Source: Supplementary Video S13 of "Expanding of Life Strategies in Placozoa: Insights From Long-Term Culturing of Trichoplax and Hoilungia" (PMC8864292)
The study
The authors keep four species of placozoans (small, flat, simple marine animals) in culture for years and describe their feeding, reproduction, regeneration and body forms. In ageing cultures with depleting food, some animals form rounded structures the authors call "spheres", which can separate from the animal.

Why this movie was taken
To examine the contents of a sphere, its surface was damaged with the laser of a confocal microscope (Zeiss LSM 710, 63x oil objective listed). The related figure uses Trichoplax adhaerens; the caption of this movie does not name the species. It is a single greyscale transmitted-light panel, apparently DIC, with no fluorescent marker shown. Scale bar 20 µm. No clock is printed, and the frame interval and the time since damage are not stated. Many of the file's frames are repeats (about 76 distinct out of 389), and the overall background brightness differs between the first and last frames.

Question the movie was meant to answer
What objects, if any, are present after the sphere is damaged, what are their shapes and sizes, and how do they behave over time?

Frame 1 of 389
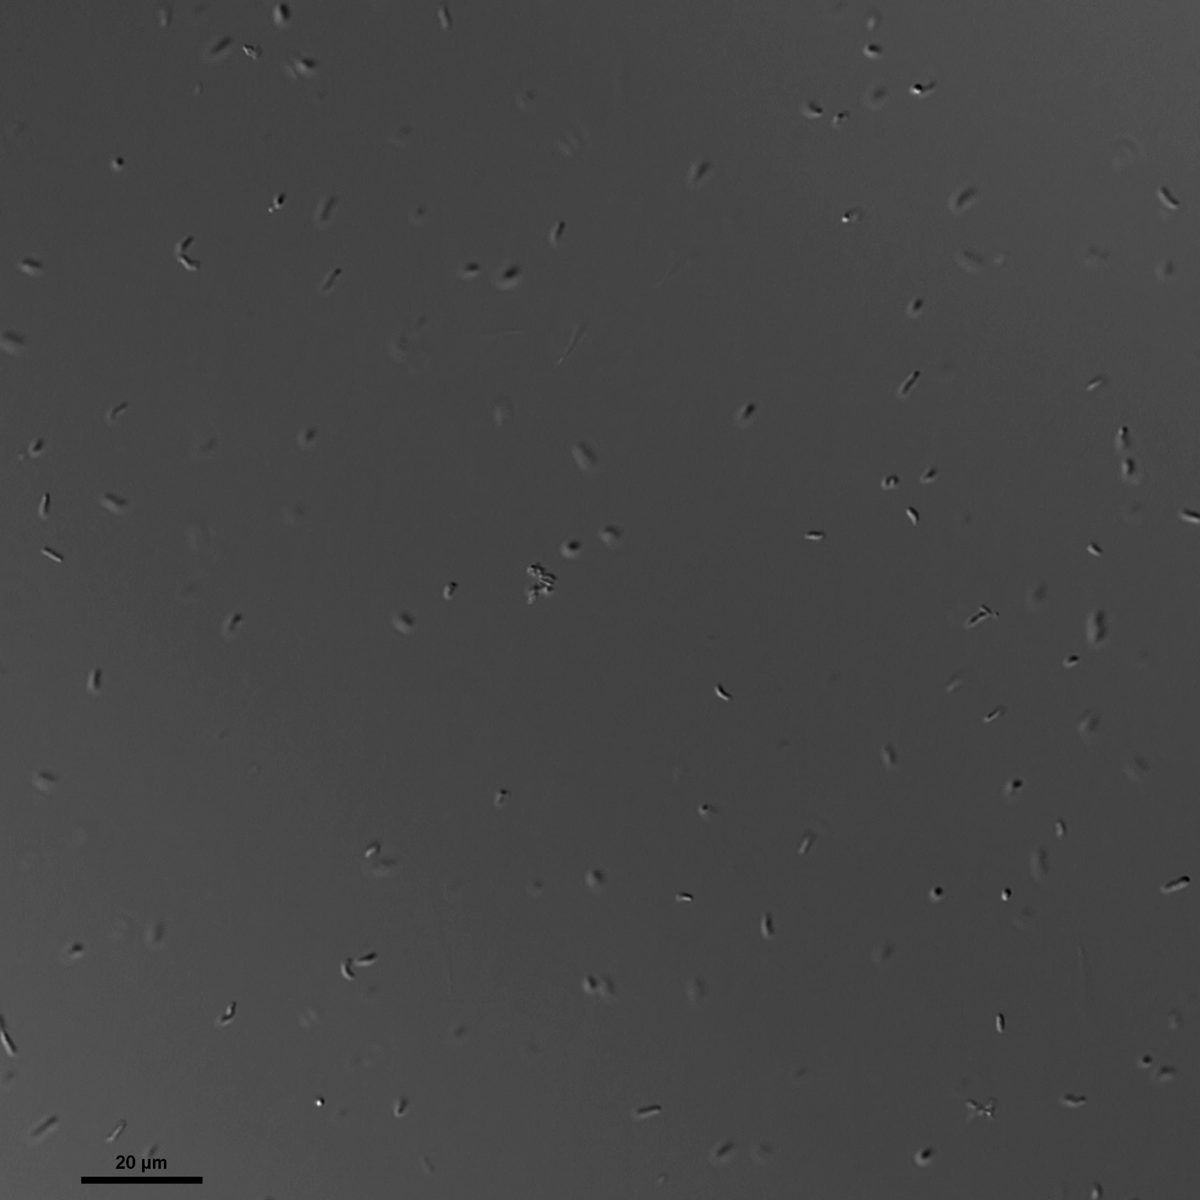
A placozoan is two epithelial sheets, a thin upper one and a thick ciliated lower one that glides over and digests microbial films, with fiber cells between them. In ageing, food-poor cultures some animals round off parts of the body into spheres, and the laser has opened one here to test whether it holds animal cells, microbes or something else. The field shows neither the sphere wall nor any recognisable placozoan cell. Instead, dozens of separate small bodies lie in clear fluid, mostly short straight or slightly curved rods about 2–5 µm long and roughly 1 µm wide, a size and shape that fit bacteria. Several sit end to end or joined at an angle, as rods do when dividing or just divided, though chance contact would look the same. A few cluster in small clumps, and several much fainter, straight threads up to about 10 µm long could be longer, thinner cells or debris. Many rods are blurred, so the population occupies depth, suspended rather than all settled on the glass. Placozoans carry intracellular bacteria, but the two known from Trichoplax H2 are at most about 1.2 µm long (PMC6784892), so most of these rods are probably too large to be such symbionts. This frame cannot separate sphere residents from bacteria of the surrounding culture water. Whether the rods swim or merely jiggle by Brownian motion needs later frames.

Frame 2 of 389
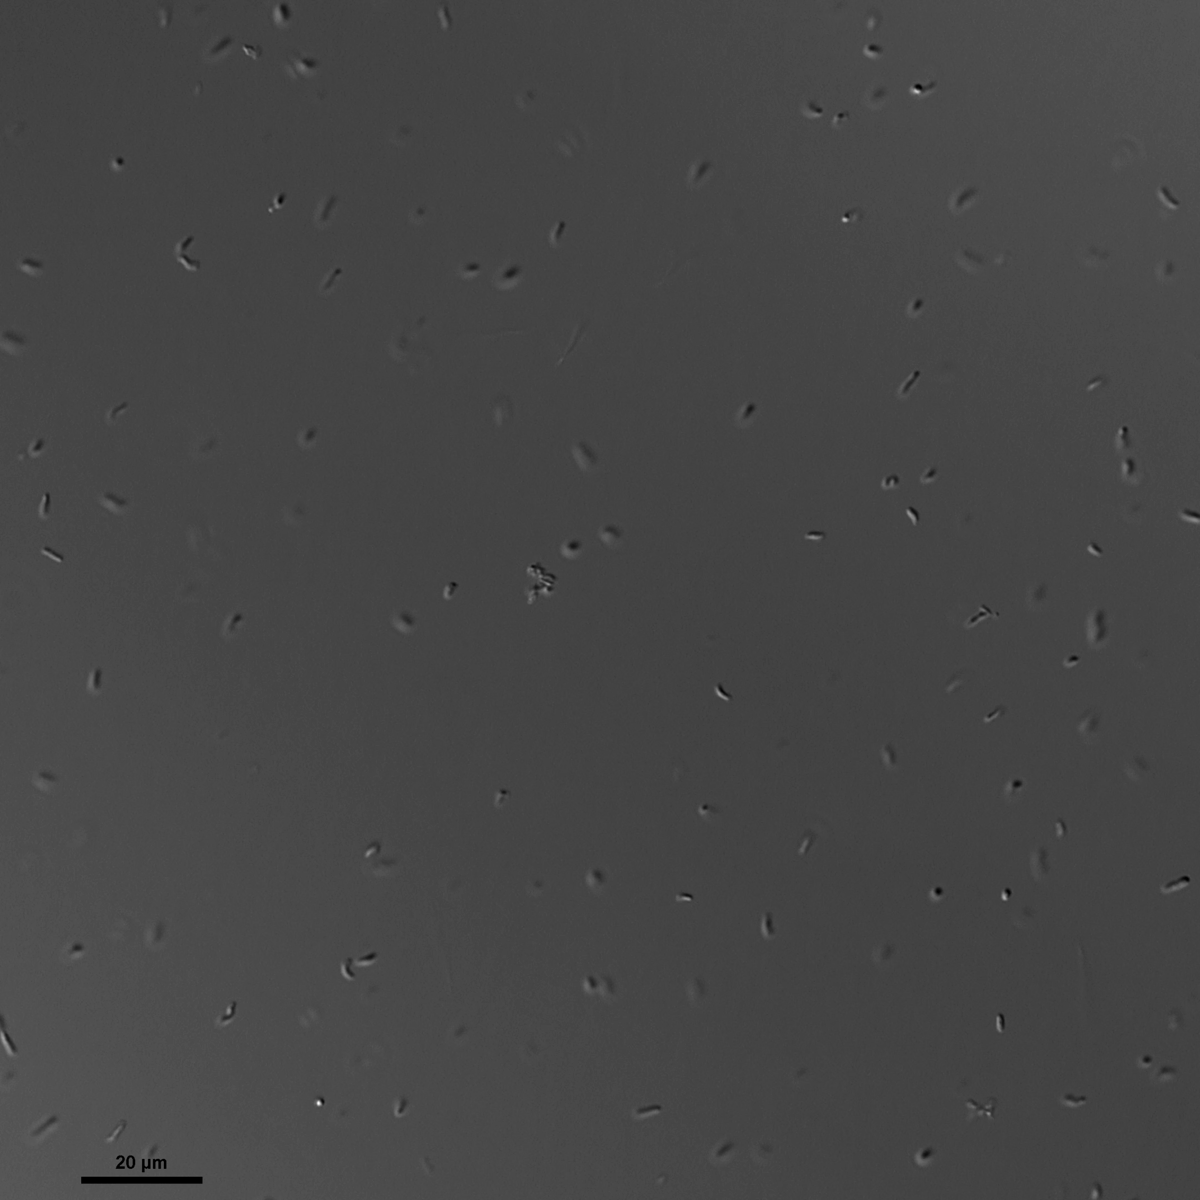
The rods did not visibly move, turn, divide or separate between these two frames: the sharp single rods, the touching pairs, the small clumps and even the blurred rods at other depths all keep their positions and angles. This does not show that the bacteria-like bodies are non-motile or stuck to the glass. Free micrometre-sized bodies in water are jostled by Brownian motion even when dead, so a perfectly still suspension more likely means that no real time passed, and this file is known to repeat many of its frames. The paired rods also stay joined as before, which cannot yet tell recent division from chance contact. Whether they swim, drift or only jiggle remains open until a distinct later frame.

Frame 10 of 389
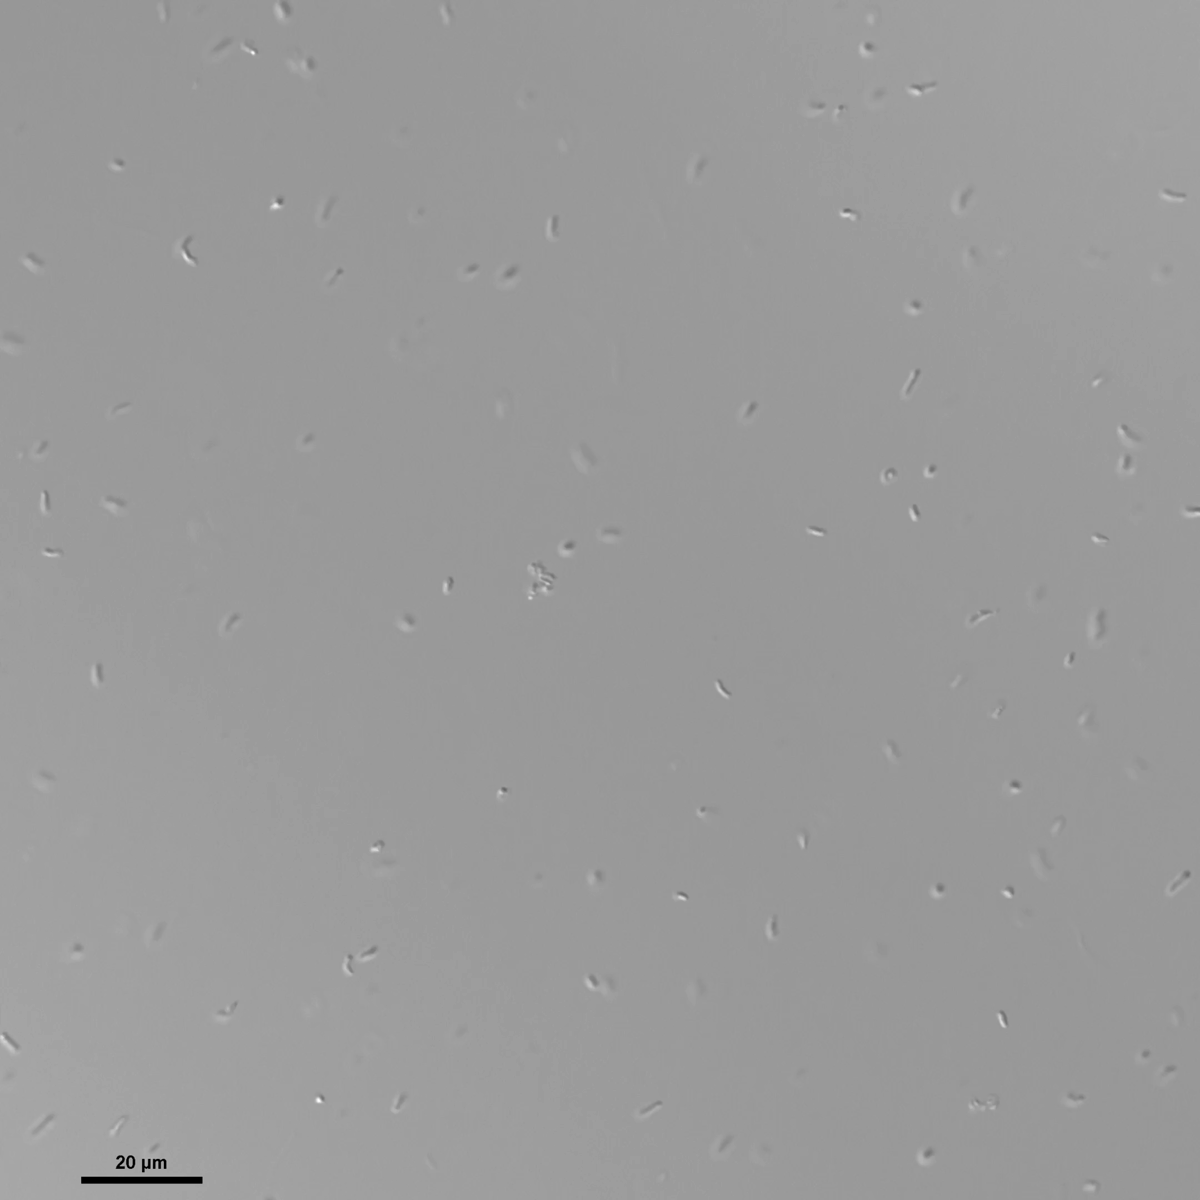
The rods are free in the fluid and are being jostled by it: between these two distinct images most shift by less than about 1 µm, the largest steps are near 2 µm, and many turn by tens of degrees, neighbours in unrelated directions. Beneath the jiggling the sharply focused rods already share a small displacement of about 0.4 µm one way, while most of the faintest bodies show none, so a weak flow may be carrying one layer. Known estimates put rods this size at roughly such steps and turns within about a second, but the interval here is unknown. The earlier stillness was repeated frames, not attachment.

The long faint threads behave differently. Every one seen before is gone from its place and others lie elsewhere, although the rods near them moved less than 1 µm. Either they left the focal plane or they move far faster than the rods, as swimming cells would.

Several touching pairs, including the V-shaped one, keep company while their angles alter slightly, but one arm of the V goes out of focus, so the arms may only overlap at different depths, and one short step cannot tell a link from passing contact. One small branched clump flattens, while the compact central cluster barely changes. The brighter background is illumination, not biology.

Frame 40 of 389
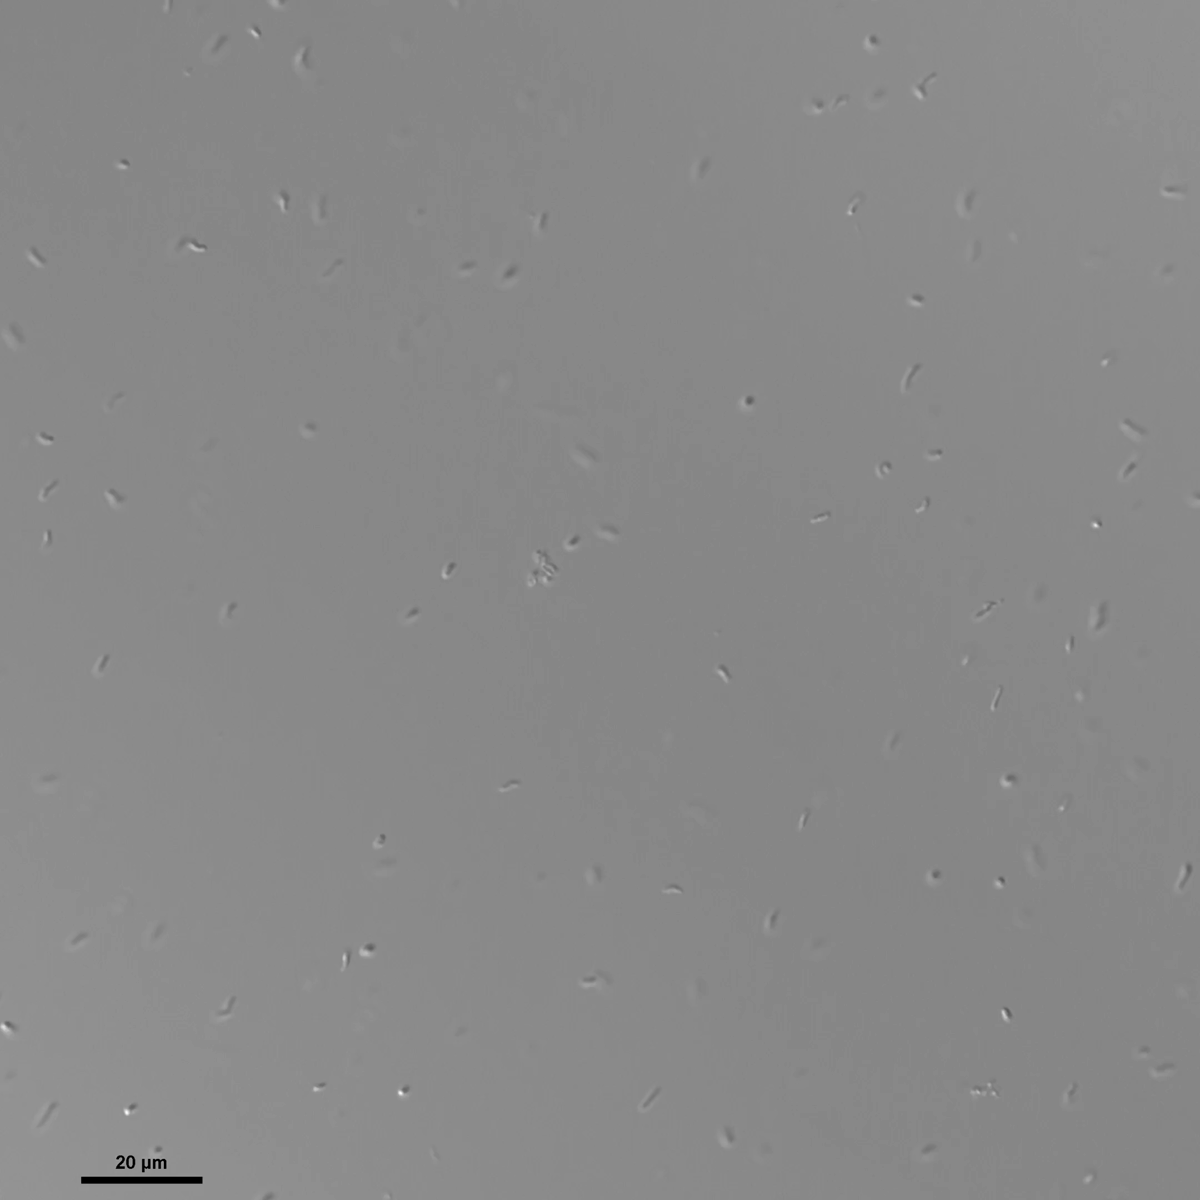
The rods still look like passive bodies carried by a slow drift: over these successive images most sharply focused ones move about 1–2.5 µm the same way, on top of their individual jiggling. The fluid is layered. Some very blurred bodies travel more than twice as fast as the focused ones, while a group of the faintest neither moves nor turns, less than free bodies of this size would jiggle, so those are probably stuck to a surface. The range of speeds rules out simple stage movement and suggests a weak flow that differs with depth. No short rod breaks away from the pack along its long axis. Faint threads, however, again show up in new places in single images and are missing from the next, too quickly for the drift that carries the rods.

Some round-looking bodies lengthen into rods, while at least one rod shrinks to a dot, so many of the "dots" are probably rods tumbling end-on, not a separate coccus type. The V-shaped pair turns substantially and its arms stay about 3 µm apart between centres, but one arm is sharp and the other blurred, so they lie at different depths and may not be attached. The central cluster travels about 1.7 µm as a unit, as adhering cells would. No clear division or separation occurs.

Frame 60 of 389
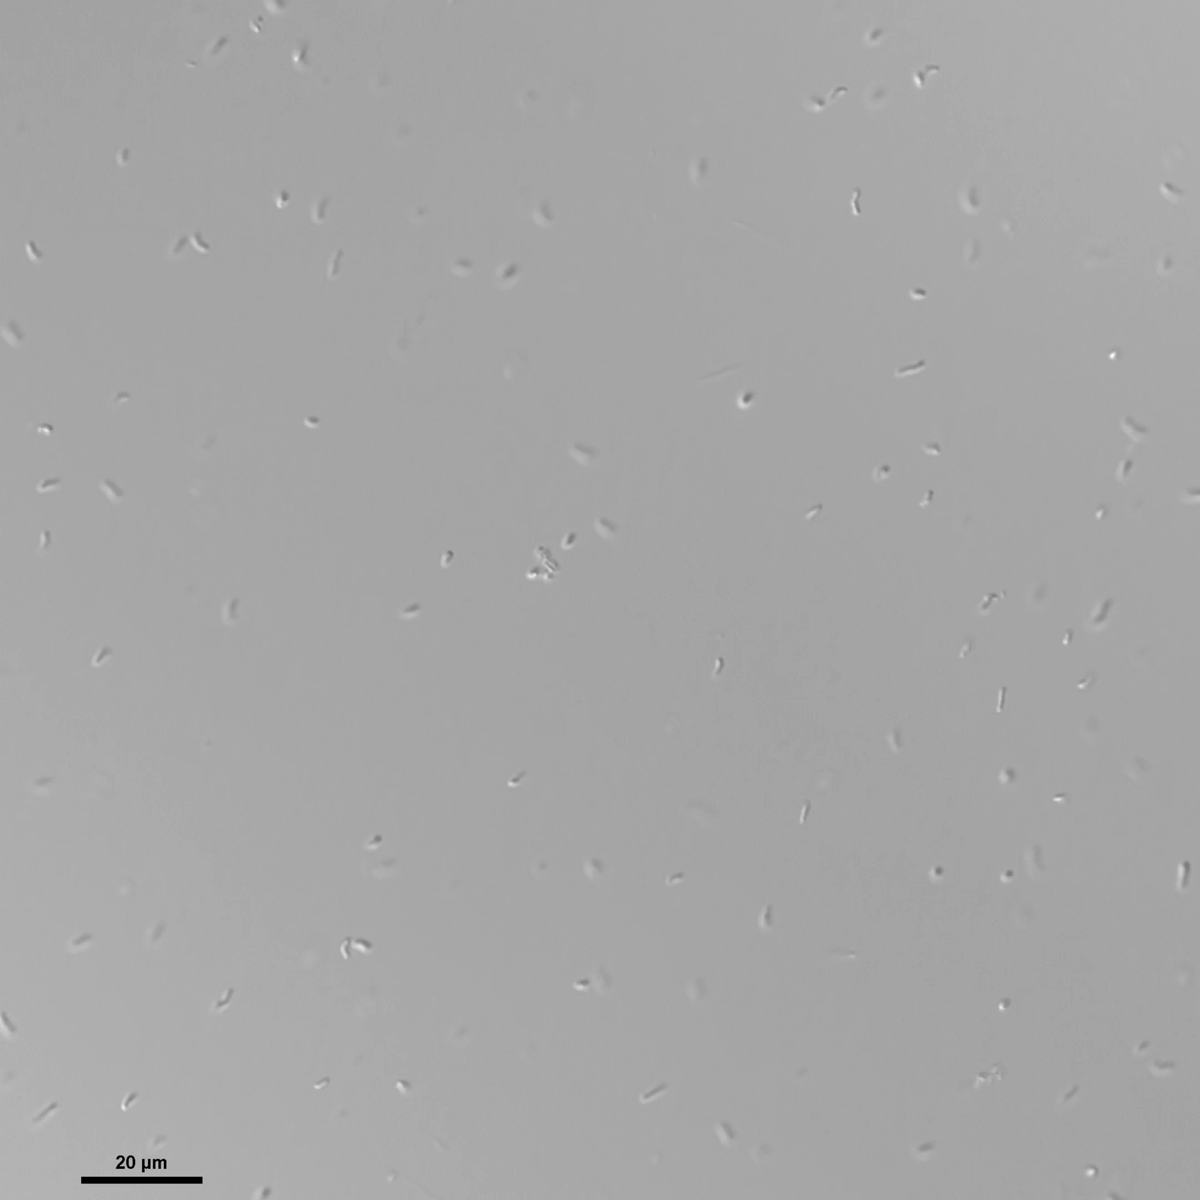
Two kinds of behaviour now separate. The short rods keep tumbling passively while the focused layer carries them along, many shifting about 0.6–1.4 µm the same way and some blurred ones not at all. A thin body about 6–8 µm long, by contrast, appears in sharp focus where none lay one image earlier. A blurred streak of similar length about 15 µm away in that earlier image is probably the same body, and a step that large is far beyond the roughly 0.5 µm typical of the rods, so it may be swimming. Two other faint threads up to about 8 µm long also appear only in the latest image; they could be fast-moving cells smeared along their path, or filaments crossing the focal plane.

Several round outlines lengthen into rods and a few rods shorten to dots, supporting end-on tumbling of one rod type.

Two neighbouring rods that were clearly apart come together, their centres closing from about 4 to 3 µm, so chance encounters do create apparent pairs; joined shape alone is weak evidence for division. Conversely, the two arms of the early V-shaped pair move from about 3 to nearly 4 µm apart and now show a gap, with one sharp and the other blurred, which weakens the case that they were linked. The small branched cluster shifts and rearranges but remains together, as loosely adhering cells would.

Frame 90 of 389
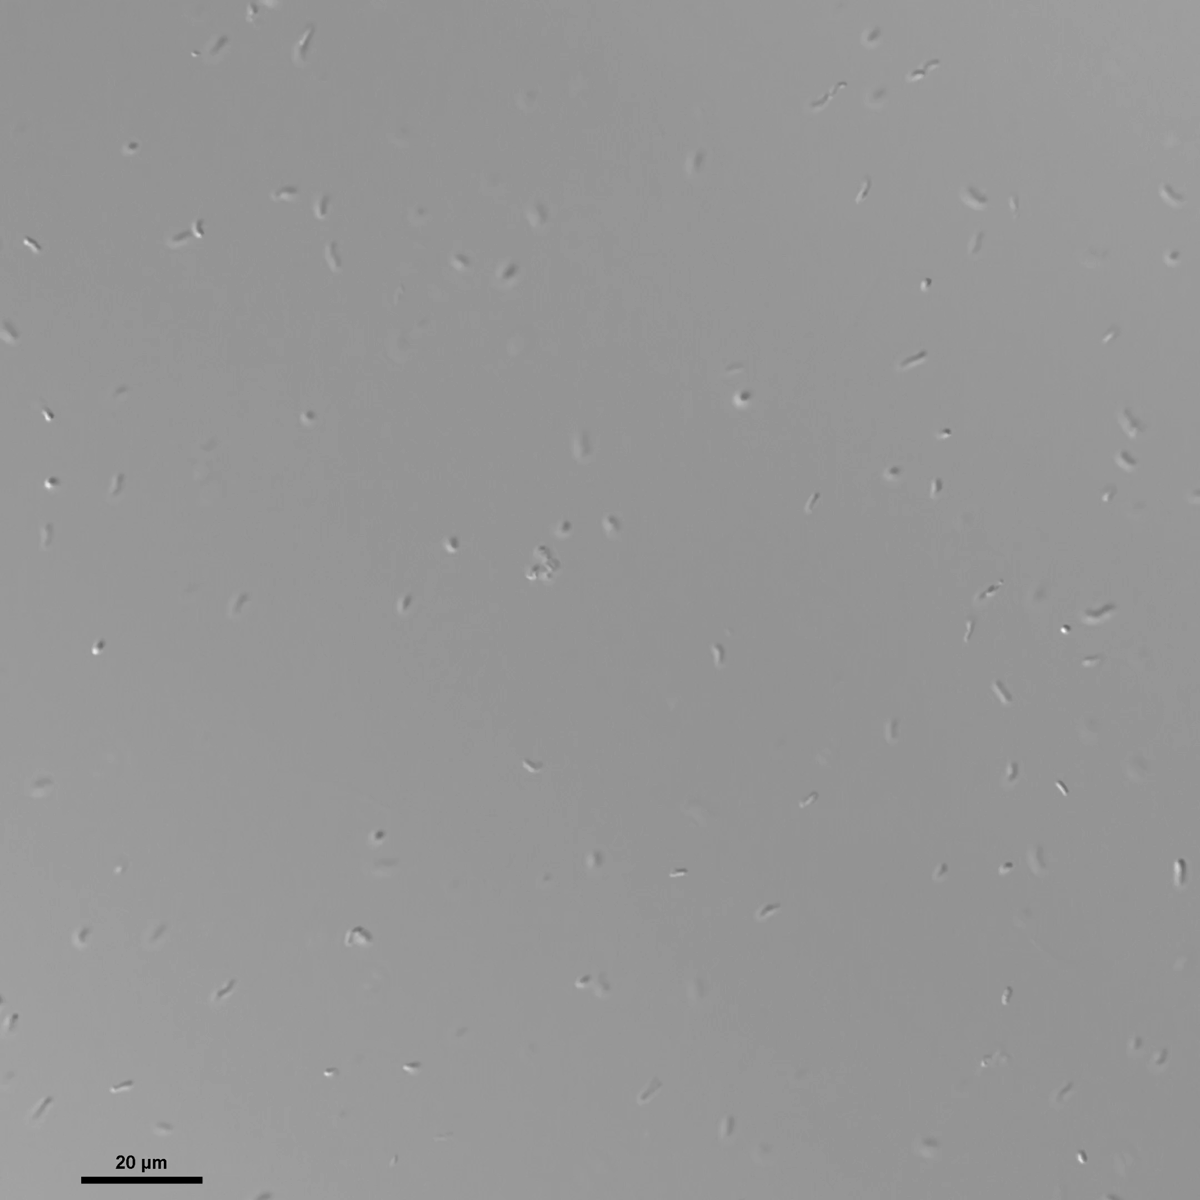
One cell is swimming. The thin body that came into view before advances about 7 µm along its own long axis in one image, then comes back about 2.5 µm in each of the next two, while the rods beside it only jiggle and drift. Flow cannot push one body back and forth along its axis, so this is active motility with a reversal. The other faint threads have gone and new ones lie elsewhere, each again present in one image only.

The short rods remain a passive suspension: many focused ones shift about 1–2.5 µm in the same direction as before, while many blurred ones stay nearly put. The compact central cluster barely moves this time and may lie in slower fluid or be lightly held to a surface.

The contacts say more about meeting and adhesion than division. The two rods that had approached each other close from about 3 to just over 2 µm between centres, fold into a compact arch and move together. Another two rods, previously lying with a gap between them, now meet end to end as a nearly straight chain. The arms of the early V-shaped pair stay nearly 4 µm apart with unequal focus, so they look like neighbours rather than a joined pair.

Rods still tumble between side-on and dot-like views, and no clear division appears.

